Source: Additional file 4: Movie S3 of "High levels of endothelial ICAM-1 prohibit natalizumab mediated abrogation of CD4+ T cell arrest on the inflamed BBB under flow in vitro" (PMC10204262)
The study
The authors perfuse human CD4+ T cells over in vitro models of the human blood–brain barrier and film how antibodies blocking T cell integrins affect their interaction with the endothelium. Natalizumab blocks α4-integrins (which bind VCAM-1); a second antibody blocks β2-integrins (which bind ICAM-1).

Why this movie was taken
It compares treatments on one model, brain endothelial-like cells made from a healthy donor's stem cells and stimulated with TNFα and IFNγ. Th1* cells were labelled with CellTracker Green (CMFDA) and pre-incubated with antibody. Three stacked panels: isotype control (top), bivalent natalizumab, bNTZ (middle), anti-β2-integrin (bottom). Phase contrast (grey) is overlaid with green fluorescence (T cells). The yellow arrow gives flow direction, right to left. The recording lasts 9 min: 4 min accumulation at low shear (0.1 dyn/cm²), then 5 min at physiological shear (1.5 dyn/cm²). Clock in min:s; scale bar 100 µm according to the caption.

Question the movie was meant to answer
Does blocking α4- or β2-integrins change how T cells interact with this stimulated endothelium under flow, compared with control antibody?

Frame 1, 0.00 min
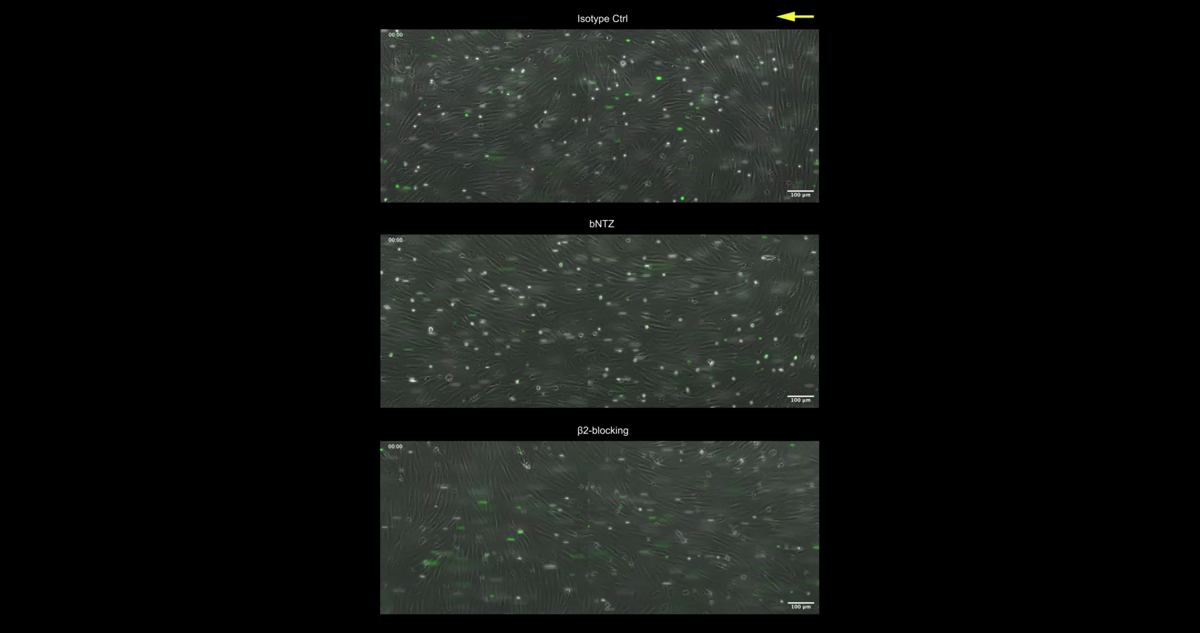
The endothelial-like cells form a confluent sheet of long, spindle-shaped cells in swirling, aligned bundles, standing in for the inflamed wall of a brain microvessel. In other brain endothelia, cytokines such as TNFα and IFNγ raise ICAM-1 and VCAM-1; how much of each this stem-cell-derived sheet displays is not shown here. A passing T cell is slowed and captured, partly through α4β1 where VCAM-1 is available. Chemokine signals then activate its integrins, and α4β1 and the β2-integrin LFA-1 (on ICAM-1) hold it still. β2-integrins also support later crawling and crossing. Blocking each family asks which bonds capture Th1* cells and which resist physiological shear.

At 00:00 the system is in early accumulation, when weak drag gives T cells time to form bonds. Th1* cells are already over all three monolayers, some as compact, bright round bodies, probably slow or arrested, others as streaks along the flow axis, cells carried past during the exposure. Control and bNTZ fields hold similar numbers of compact bodies, among streaks; the β2-blocked field has only about half as many and is the most streaked. This could be an early hint of weaker capture, but one frame cannot separate that from unequal cell delivery, or show that any cell is firmly bound.

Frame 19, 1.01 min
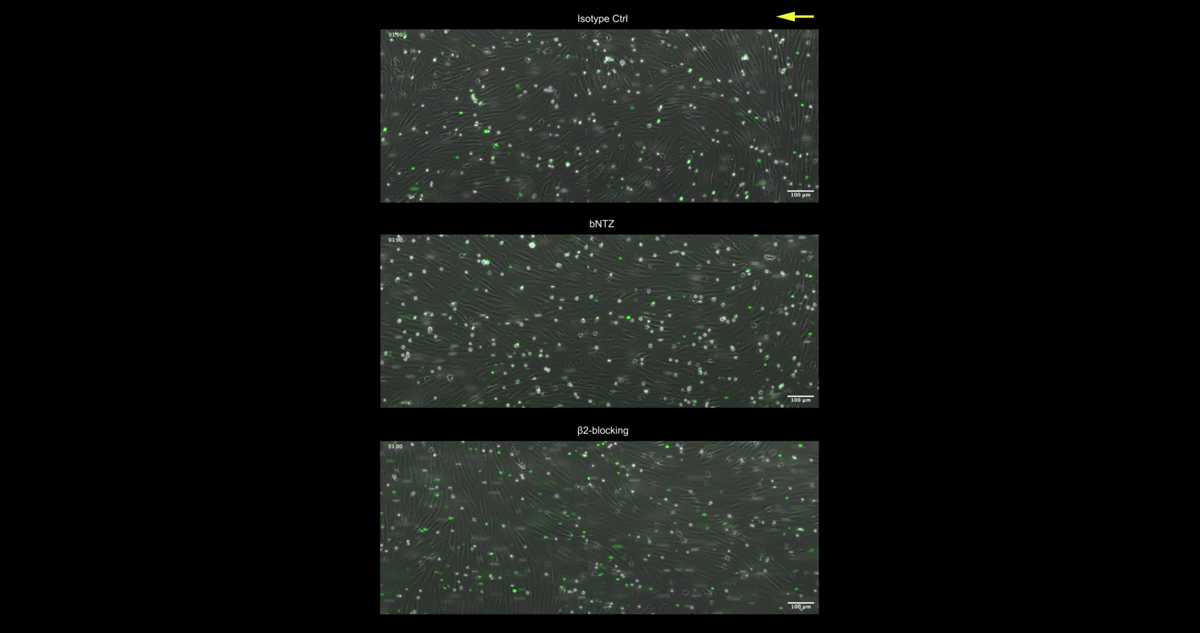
Th1* cells are settling onto the monolayers and, in the control and bNTZ fields, starting to hold. At low shear, new cells keep arriving, and compact cells become more numerous under all three antibodies. Some bonds already resist the flow: between 00:50 and 01:00 about two in five labelled cells keep their places in the control and bNTZ fields, and some 25 in each have held for at least 30 s, including a bright bNTZ cell in place since about 20 s. Roundness alone is a poor sign of arrest, because most compact control cells seen at 00:00 soon disappeared from their positions.

With α4 blocked, bNTZ cells accumulate and hold as well as controls so far, so other contacts, probably LFA-1 on ICAM-1, can hold cells under weak drag. The β2-blocked field carries a similar number of labelled cells, but almost none stays in place for even 10 s. Its cells are therefore delivered to the surface yet drift, roll or touch only briefly; the shortfall is in arrest, not supply. Physiological shear has yet to test these bonds.

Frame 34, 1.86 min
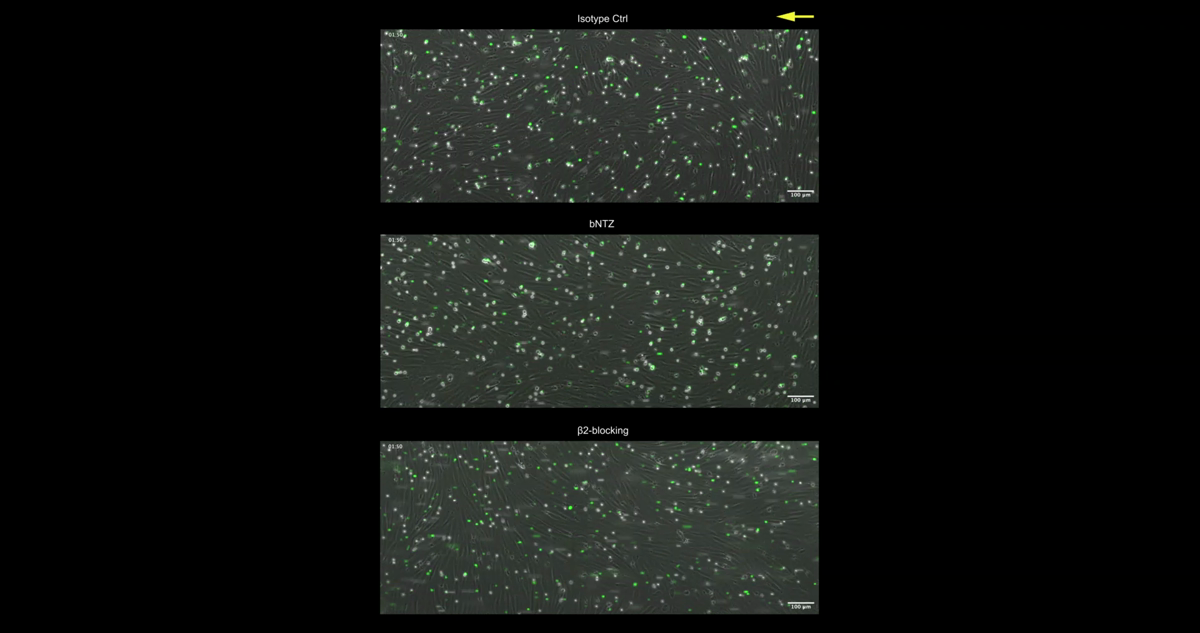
Capture is now turning into arrest where β2-integrins are free to work. Under isotype control, Th1* cells become denser over the 50 s and streaks thin out, so more of the visible cells are slow or held. Some control cells have lost their bright rounded look and appear duller and less regular, perhaps because they are beginning to spread and enlarge their contact, though focus could contribute.

With α4 blocked, arrest continues: the bright bNTZ clusters and several single cells keep their places while new cells arrive around them. This strengthens the idea that β2-integrins, probably LFA-1 on ICAM-1, can hold cells at low shear without α4.

In the β2-blocked field, compact cells are also numerous, but several bright ones seen at 01:00 are gone and others have appeared, with streaks still passing. Cell supply therefore looks adequate, and the deficit probably lies in stable arrest. α4β1 on VCAM-1 may still slow some cells, but sampling every 10 s cannot distinguish rolling from free passage.

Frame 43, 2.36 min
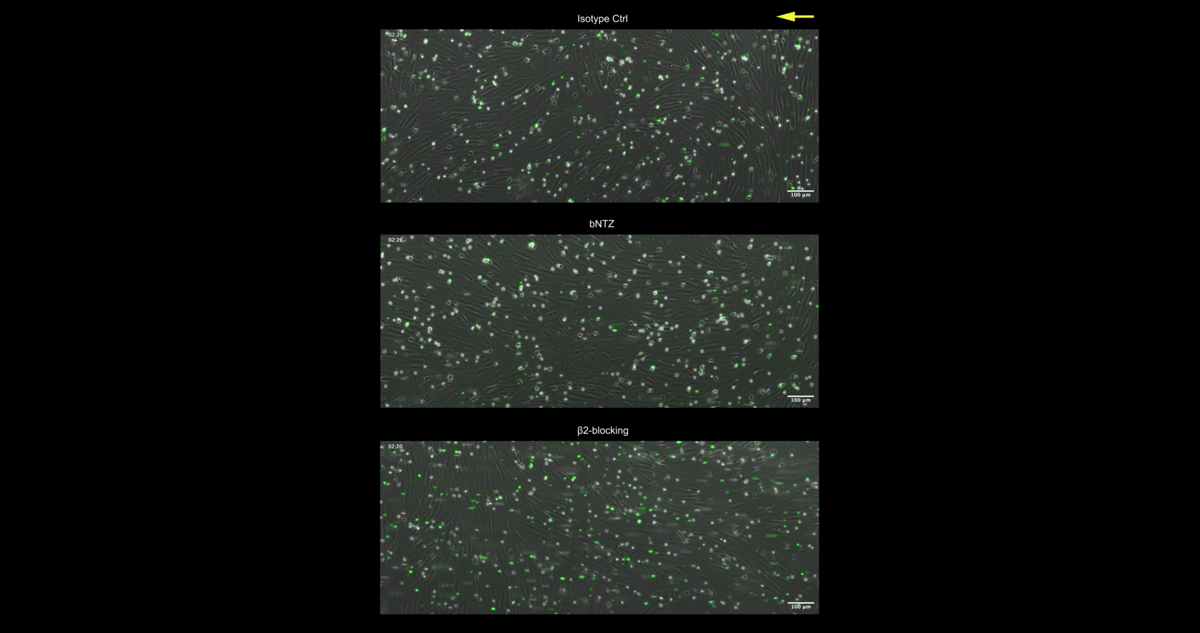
The Th1* cells are still in the low-shear phase, and a stably held population is building up mainly where β2-integrins can work. Under isotype control, many cells near the top of the field keep their places for the 30 s, and more of them look dull-centred and irregular. That fits spreading on the endothelium, probably as LFA-1 engages ICAM-1, though the outlines are too small to be sure.

With α4 blocked, several bright bNTZ cells stay put and new rounded cells arrive, but two loose groups seen at 01:50 are gone 10 s later. Holding is therefore less uniform than my last note implied: some contacts last while others let go even under weak drag. Most bNTZ cells also remain rounder and brighter than controls, perhaps reflecting less spreading, or simply focus.

In the β2-blocked field, supply remains high, yet most compact cells are replaced between frames and streaks persist. α4β1 alone still appears insufficient to arrest most of them.

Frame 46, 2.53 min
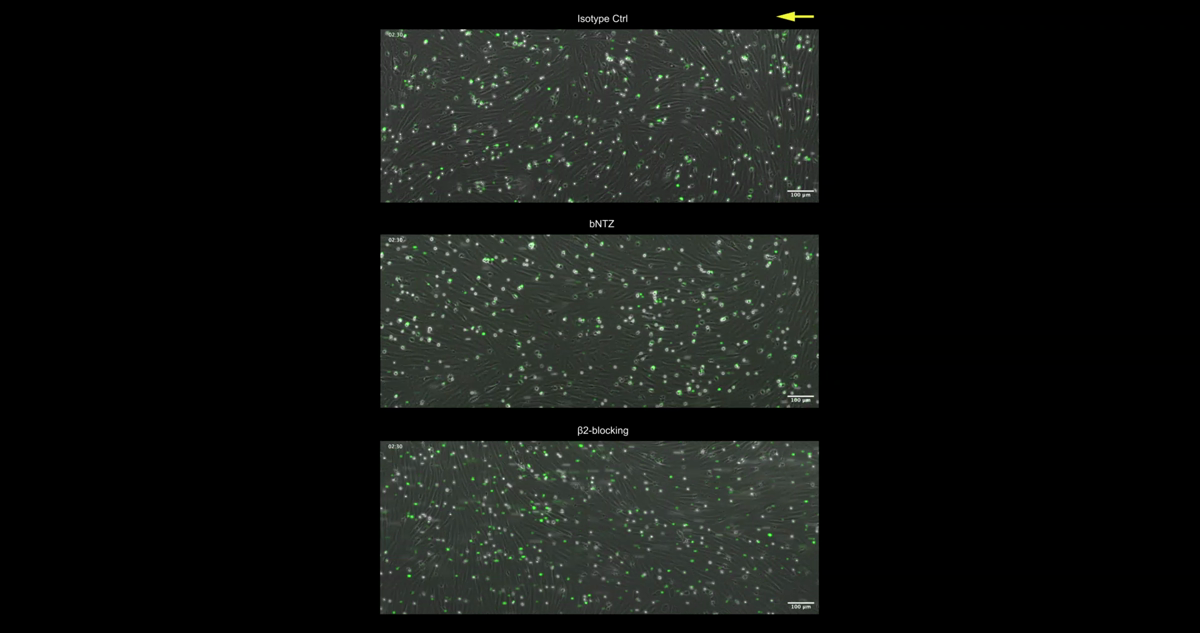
The Th1* cells are still in the low-shear phase, sorting into those that hold for 10 s and those that move on. In the bNTZ field, several bright round cells keep their exact places, including the long-lived cluster. New cells now sit beside some of them, though part of another group has left. Arrest without α4 therefore persists, probably through LFA-1, alongside continued turnover. Controls show the same mixture: irregular, dull-centred cells stay while many small bright ones are replaced.

With β2-integrins blocked, nearly the whole pattern changes. Most CMFDA spots there also lie apart from any phase-bright body, whereas in held bNTZ cells the two coincide. If the channels are taken one after the other, those cells moved between exposures; uneven labelling could contribute. Thus even compact β2-blocked cells are probably drifting, rolling or pausing briefly, consistent with α4β1 failing to provide stable arrest in most of them.

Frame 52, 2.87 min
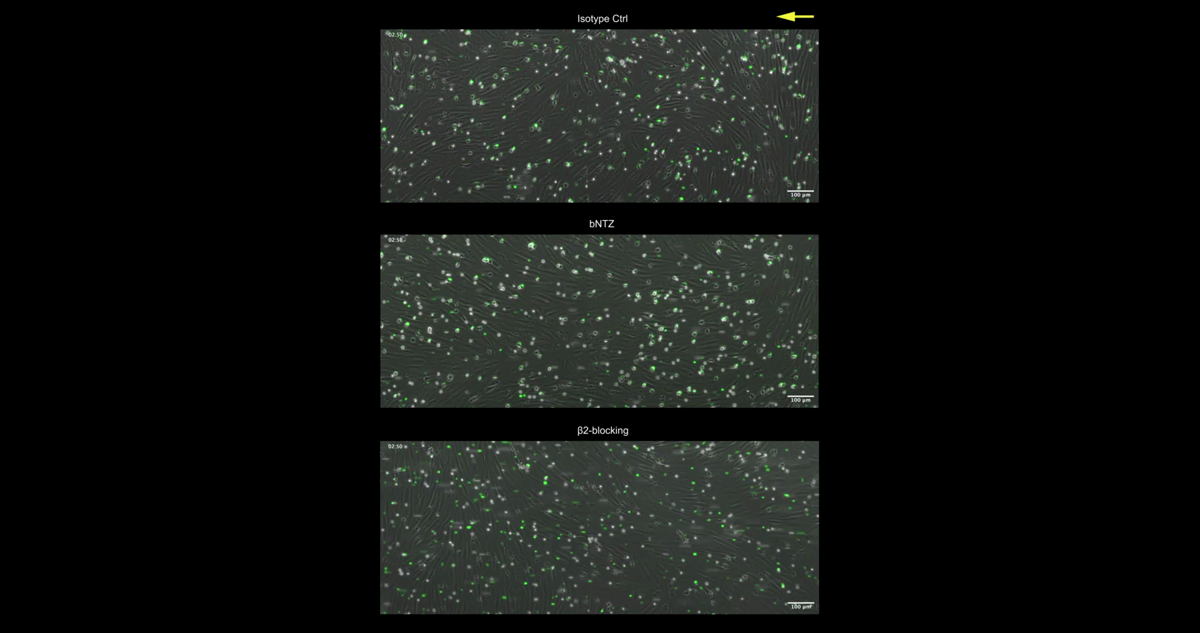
The Th1* cells remain in the low-shear phase, and the 20 s from 02:30 to 02:50 extends the same sorting rather than starting a new step. Under isotype control, many dull-centred, irregular cells in the upper field keep their places while small bright cells lower down are replaced, as expected if an arrested population persists beneath a moving supply. With α4 blocked, the long-lived cluster and several single bNTZ cells also hold, while part of a central group leaves and other rounded cells appear. LFA-1 probably sustains these arrests, but capture is still incomplete.

With β2-integrins blocked, a conspicuous CMFDA-bright group is gone by 02:40, and most of the pattern changes again by 02:50. Two labelled cells, one strong and one dim, have nevertheless kept their places since about 02:10, so holding is rare rather than absent, perhaps through α4β1 on VCAM-1 or incomplete blockade. The similar cell density in this field therefore measures supply more than adhesion; physiological shear will test which bonds last.

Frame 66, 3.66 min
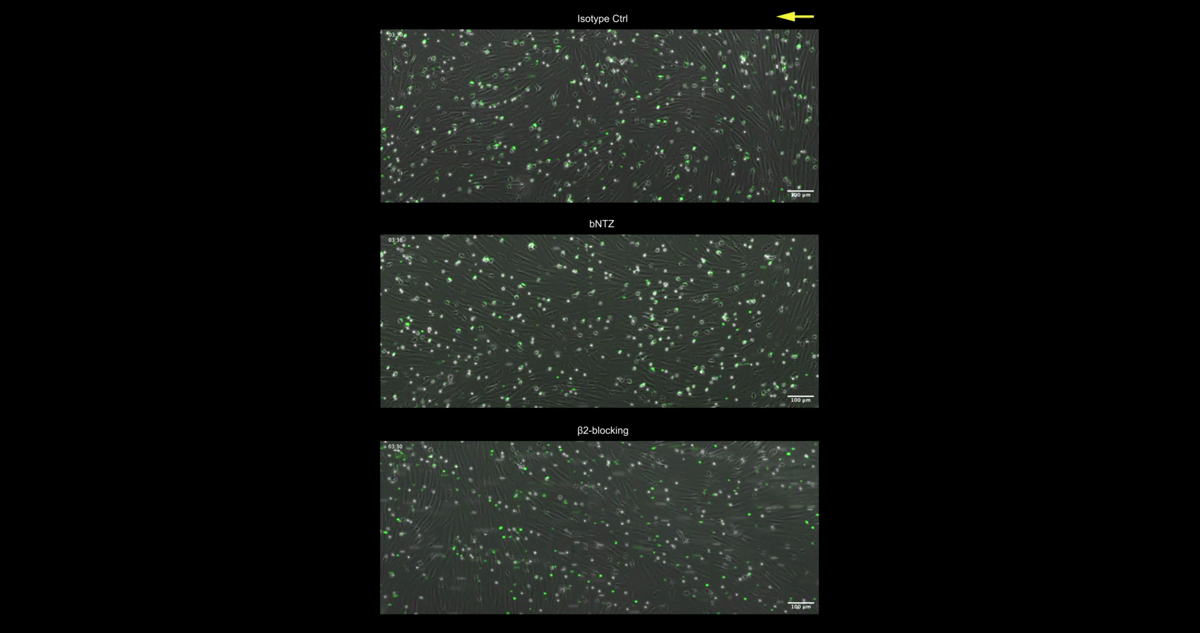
The Th1* cells are still accumulating at low shear, as the clock reads 03:30, and 40 more seconds deepen the contrast between holding and passing. Under isotype control, many dull-centred, irregular cells in the upper field stay put, while the small bright cells among and below them keep being replaced. With α4 blocked, the long-lived cluster and several single bNTZ cells also hold throughout, so β2-integrins, probably LFA-1 on ICAM-1, can sustain arrest for minutes under weak drag. Fewer labelled bNTZ than control cells have been held for at least 30 s, however, about 77 against 113, although both fields are equally crowded. α4 may therefore help turn contact into arrest, or the two fields may simply differ.

The bNTZ field now shows small bright cells alongside duller, irregular held ones, much like the control. On average its held cells still keep a brighter halo than held controls, which could mean less spreading; but its passing cells look brighter too, so focus may explain much of the difference.

With β2-integrins blocked, the CMFDA-labelled pattern still changes almost completely every 10 s and streaks persist. Only a few labelled cells have stayed in place, so longer contact time has not let α4β1 compensate.

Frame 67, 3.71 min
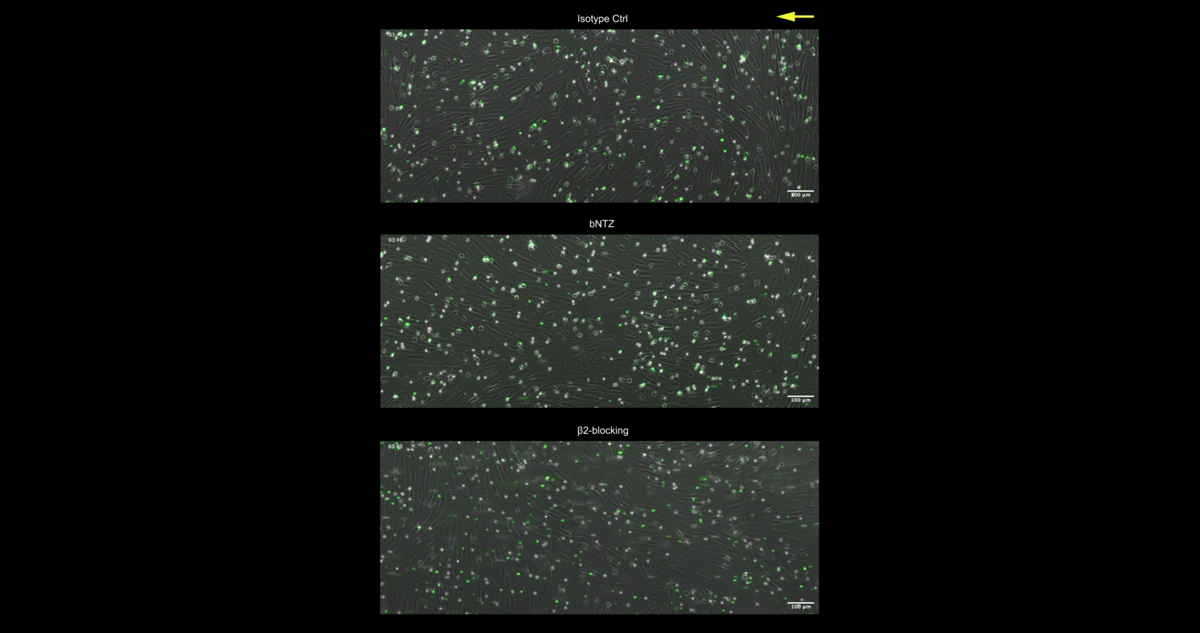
Ten seconds on (clock 03:40, still low shear), the Th1* cells remain split into an arrested set and a moving set. With α4 blocked, nearly all the larger bNTZ cells with a clear outline stay exactly where they were, whereas most of the small bright dots between them are replaced. The control shows the same split: dull-centred cells hold while small bright ones in the middle and lower field thin out. The small dots are probably cells drifting or rolling just above the focal plane, so outline is a better guide to arrest than the roundness or brightness I used early on.

By that guide, β2-blocked cells rarely arrest: their field is almost entirely small dots and streaks, and a CMFDA-bright group in its lower left part is gone. A few stay put, including one strongly labelled cell, perhaps held by α4β1 or incompletely blocked β2. These unanchored cells should be the first swept away when shear rises.

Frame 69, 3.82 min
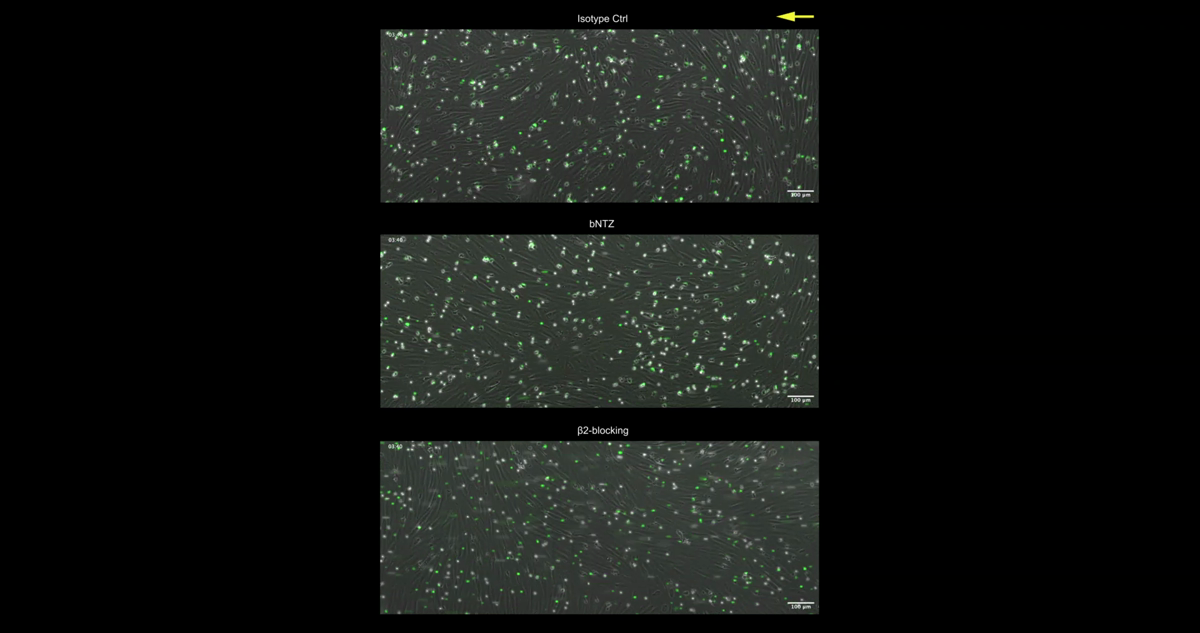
The T cells have not been sampled again: the clock still reads 03:40 in all three fields, so this is the same recorded moment and no biological time has passed. Even the streaked Th1* cells in the β2-blocked field, which were being carried along during the exposure, sit exactly where they were. The apparent stillness of β2-blocked cells is therefore not late arrest, and the unchanged control and bNTZ cells add no evidence of firmer holding.

The interpretation stands. At low shear, β2-integrins, probably through LFA-1 on ICAM-1, appear to sustain most lasting arrests, with or without α4. The T cells are still in the accumulation phase, so the strength of these bonds under physiological shear remains untested.

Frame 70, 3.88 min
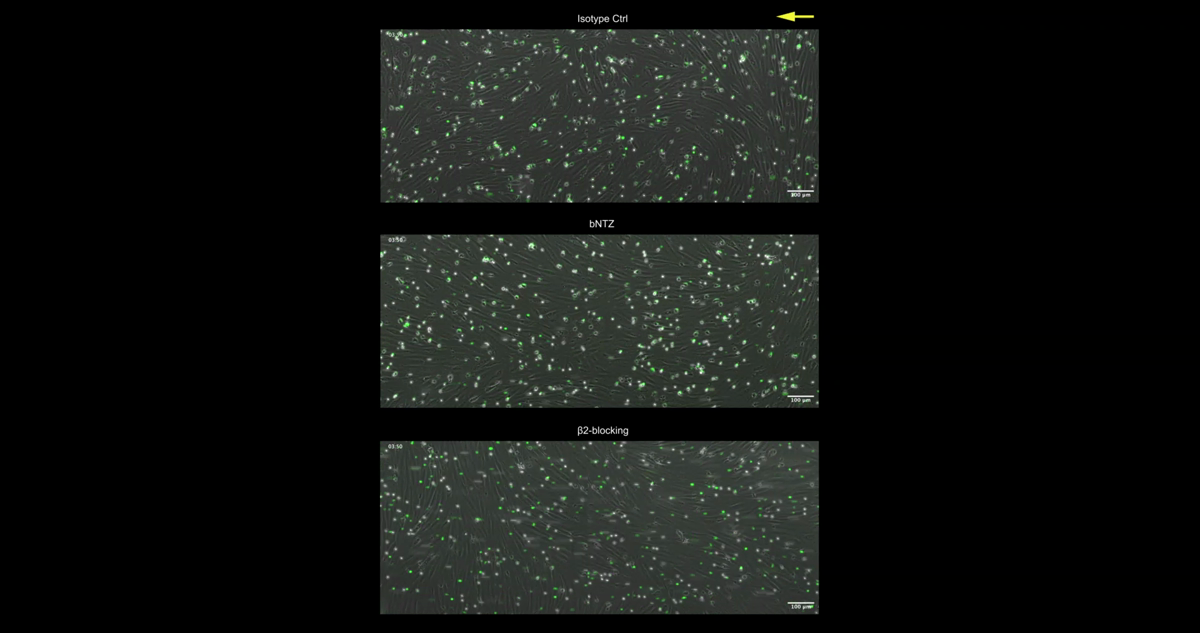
The Th1* cells have advanced one sample (clock 03:50), near the end of low-shear accumulation, with the same division between arrested and moving cells. With α4 blocked, the outlined, dull-centred bNTZ cells in the middle of the field all keep their places, as do several CMFDA-bright ones, while many small dots between them are replaced. A few extra cells now crowd beside one held pair, leaving a small clump. Arrested cells may slow passing neighbours, but a chance overlap of drifting cells would look the same in one sample. Control cells still show a large held set beneath a changing supply.

With β2-integrins blocked, almost every dot is in a new position and streaks along the flow remain frequent. About five labelled cells hold, two of them for more than 1.5 min, so arrest is rare but possible, through α4β1 or incomplete blockade. Unless this changes, few β2-blocked cells will be anchored when shear rises.

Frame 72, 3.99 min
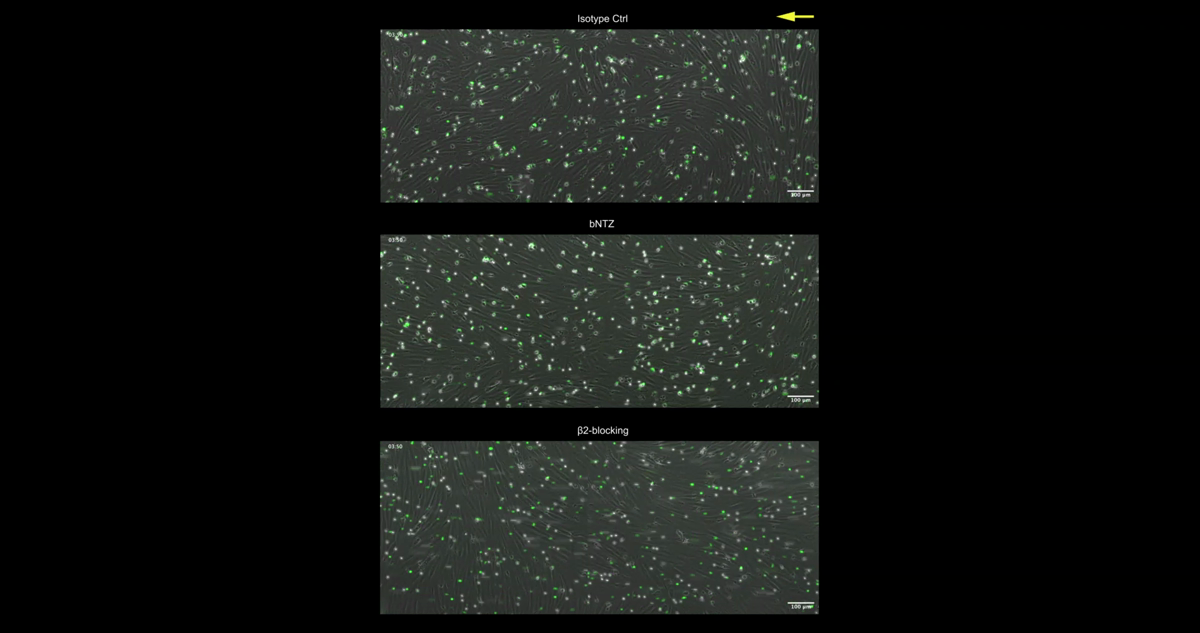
The T cells have not been sampled again: the clock still reads 03:50 in all three fields, and every Th1* cell, including the cells streaked by flow in the β2-blocked field, sits exactly where it was. No biological time has passed, so this stillness says nothing about firmer holding under any antibody.

The T cells are therefore still at low shear, about 10 s before the scheduled rise to 1.5 dyn/cm². Drag on each cell should then increase about 15-fold, enough to separate cells held by several strong integrin bonds from those resting or drifting on the endothelium. If β2-integrins do sustain the lasting arrests, many outlined control and bNTZ cells should remain while most β2-blocked cells are carried away. A marked loss of bNTZ cells would instead mean that α4 reinforces bonds that looked sufficient under weak drag.

